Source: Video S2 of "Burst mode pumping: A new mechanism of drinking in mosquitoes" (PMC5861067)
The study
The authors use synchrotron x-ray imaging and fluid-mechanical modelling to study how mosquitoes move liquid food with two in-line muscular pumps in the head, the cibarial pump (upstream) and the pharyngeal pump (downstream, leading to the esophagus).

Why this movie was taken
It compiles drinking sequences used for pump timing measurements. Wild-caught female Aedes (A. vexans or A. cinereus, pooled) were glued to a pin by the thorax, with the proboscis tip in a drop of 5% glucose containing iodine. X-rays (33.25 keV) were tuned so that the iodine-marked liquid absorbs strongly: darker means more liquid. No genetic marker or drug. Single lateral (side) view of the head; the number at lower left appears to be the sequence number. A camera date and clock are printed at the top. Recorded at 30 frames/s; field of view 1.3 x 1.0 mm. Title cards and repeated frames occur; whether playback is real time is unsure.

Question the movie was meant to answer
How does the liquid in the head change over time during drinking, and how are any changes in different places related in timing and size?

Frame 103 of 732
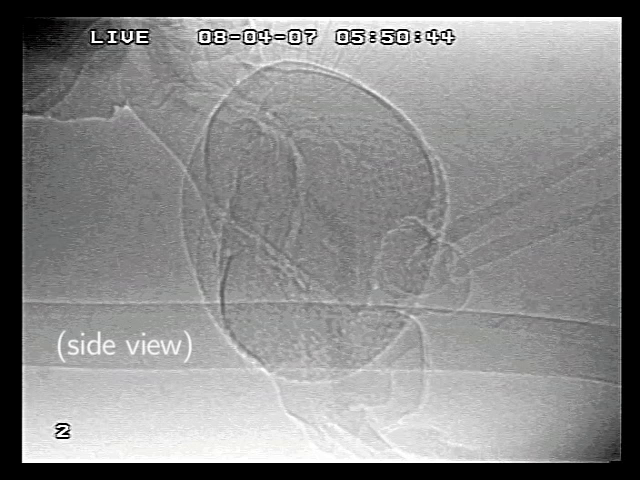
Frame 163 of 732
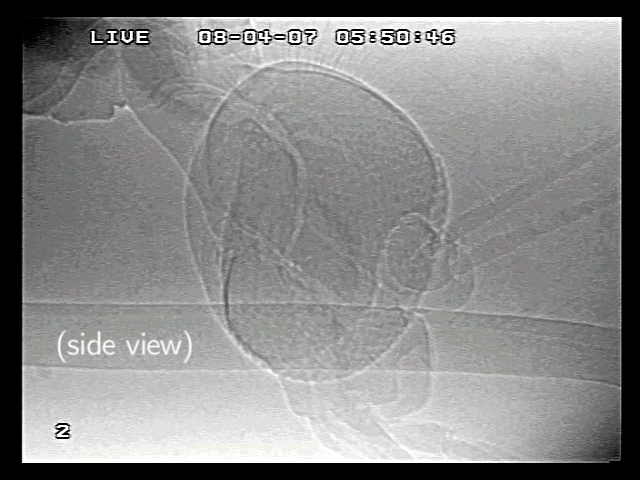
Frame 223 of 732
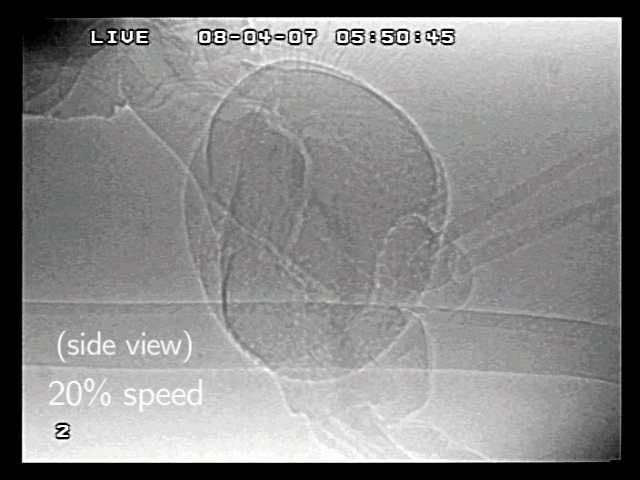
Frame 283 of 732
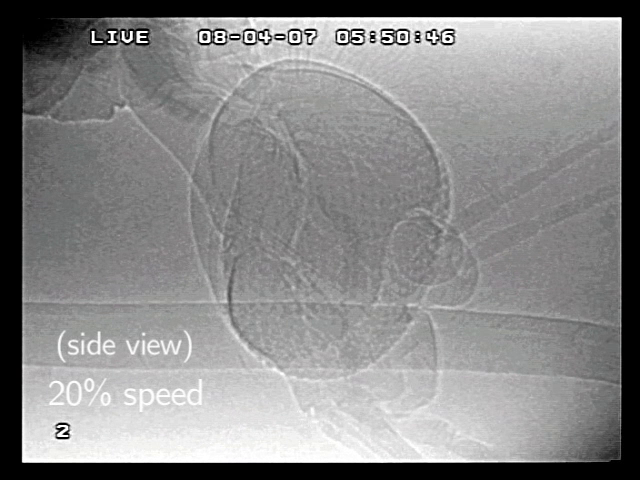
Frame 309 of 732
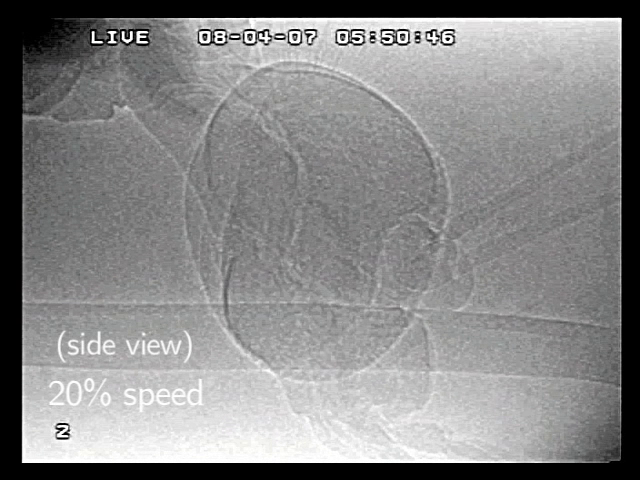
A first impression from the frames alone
One pharyngeal stroke far larger than the ordinary strokes around it. Seen: in side view at least three small wall shifts with hardly any darkening come first, then the pharynx swells into a dark rounded pool (frame 144; replay 240-253) that is gone by frame 157. A comparable single large oval forms in the dorsoventral recording (514-523), followed later by only a very weak stroke. The large pharyngeal pool is several times the cibarial pool in projected area. Inference: the animal has at least two stroke sizes instead of one fixed displacement, and changes the downstream pump much more than the upstream one. The closing title card calls this burst mode pumping, which is the authors' claim. There is one large stroke per recording, so how often it occurs and whether sizes are truly bimodal cannot be judged here.

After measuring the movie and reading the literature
Mosquito takes one outsized gulp while drinking
Amid small rapid sips, a mosquito's rear head pump once fills into a large pool and empties into the gut; this is the "burst mode" that the source paper itself announces, and the file checked here is in fact its burst-mode example movie.

What could not be tested comes first: whether mosquito pump strokes fall into two separate sizes needs every stroke from uncut recordings, and the supplied burst clips are short and chosen by the authors.

What is seen is clear. A mosquito sips by cycling two small head pumps. In 2 of 2 recordings in this movie the downstream, pharyngeal pump once fills into a dark pool over about a quarter of a second and empties in about a twentieth. In side view its signal is 0.148 against a scatter of 0.005, and the foregut darkens as it empties. In dorsoventral view it is 0.133, and 0.154 in the replay. The small strokes around it have support too. A weak dorsoventral stroke follows, with a pharyngeal signal about a seventh of the large one in a single frame, and before the side-view burst the pump wall moves by only 1-2 pixels. I first reported the weak stroke as absent because my cibarial box was misplaced.

The camera clock links this animal to a continuous-drinking clip ending two seconds earlier. There, ordinary pharyngeal strokes are lost in noise, so the burst is at least 13 times larger, while the cibarial pump changes 2.4-fold. In a second animal 8 of 8 bursts (0.061-0.145) exceed 10 of 10 ordinary strokes (0.013-0.021). Three further bursts in what appears to be the first animal are much smaller, 0.034-0.056, which speaks against a fixed burst size and narrows the gap. The idea that the animal does not have one fixed displacement, and changes the downstream pump more, is supported in these animals; "two sizes" is only partly supported. Muscle recruitment and trigger are untested.

None of the event is new. The paper is titled after it, tabulates 31 bursts from 10 specimens, plots two in Fig 1f and models the mode in Fig 4. The supplied file is the paper's own burst example, apparently exchanged with the file listed as Video S3.

A modest question remains. The 76-fold pharyngeal volume ratio rests on an assumed ordinary pump height. My ratios in one animal are about 3 to 11, and another group reports larger ordinary strokes in related species. Uncalibrated grey levels, movement in control boxes and noise-limited lower bounds mean this does not refute the paper's figure.

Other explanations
1. A broad range of stroke sizes with bursts as its tail (about 30%). For: bursts from 0.034 to 0.147 across two specimens, clips pre-selected, and Fig 1f peaks near 1 between ordinary strokes and bursts of 2.2 and 3.3. Against: no overlap in 8 bursts versus 10 strokes of one animal.
2. Small strokes carry similar volume but look faint because of gas or dilution (under 5%). For: air does pass through the pumps in some sequences (Fig 5). Against: wall movement before the burst is small too (1-2 px); the paper says tracheal displacement confirms small ordinary expansion.
3. Head movement, gain or splice (under 2%). For: the head shifts up to 7.7 px during the stroke. Against: the signal survives registration, side-view controls are flat, no image jump was flagged there, and it appears in both views.
4. The burst clears air (cannot tell): no clear bubble in the frames viewed, but the proboscis canal is out of view and Video S6 was not measured.

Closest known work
PMC5861067 (source, opened): nearest; the same event, named, timed, plotted and modelled. Left as new: nothing about the event itself, only my rough absorption ratios.
PMC4604556 (opened by passages): x-ray pump timing in Ae. togoi and An. sinensis, CP before PP, phase-averaged cycles; no large single stroke in the passages read.
PMC5619709 (opened by passages): ordinary stroke volumes of 1.64 nL (Ae. albopictus) and 2.24 nL (Ae. togoi), mean flow 16.8 and 13.7 nL/s; no burst in the passages read. These far exceed the source's modelled continuous PP change of 0.10 nL and 0.58 nL/s, but species and solution differ.
PMC4738329: search abstract only, not opened.

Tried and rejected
Automatic pump finding over all 31 Video S4 sequences failed, locking on to overlay text, edges and foregut, so no population histogram was made. The first dorsoventral CP box missed the pump and led me to report, wrongly, that no weak later stroke was present; a box placed on the darkening found it. The CP replay trace drifts to -0.05 early in the clip, so its replay amplitude is approximate. Null boxes in checks were often noisier than the PP signal itself, so continuous values there are noise limits. Alternative controls in animal B still carried about 4 Hz movement. The 0.605 value for sequence 10 with the background box is an artefact; the other boxes gave 0.117-0.127. The numeric wall-control printout was cut off, so that comparison rests on the plot. Subsampling may underestimate Video S4 peaks.

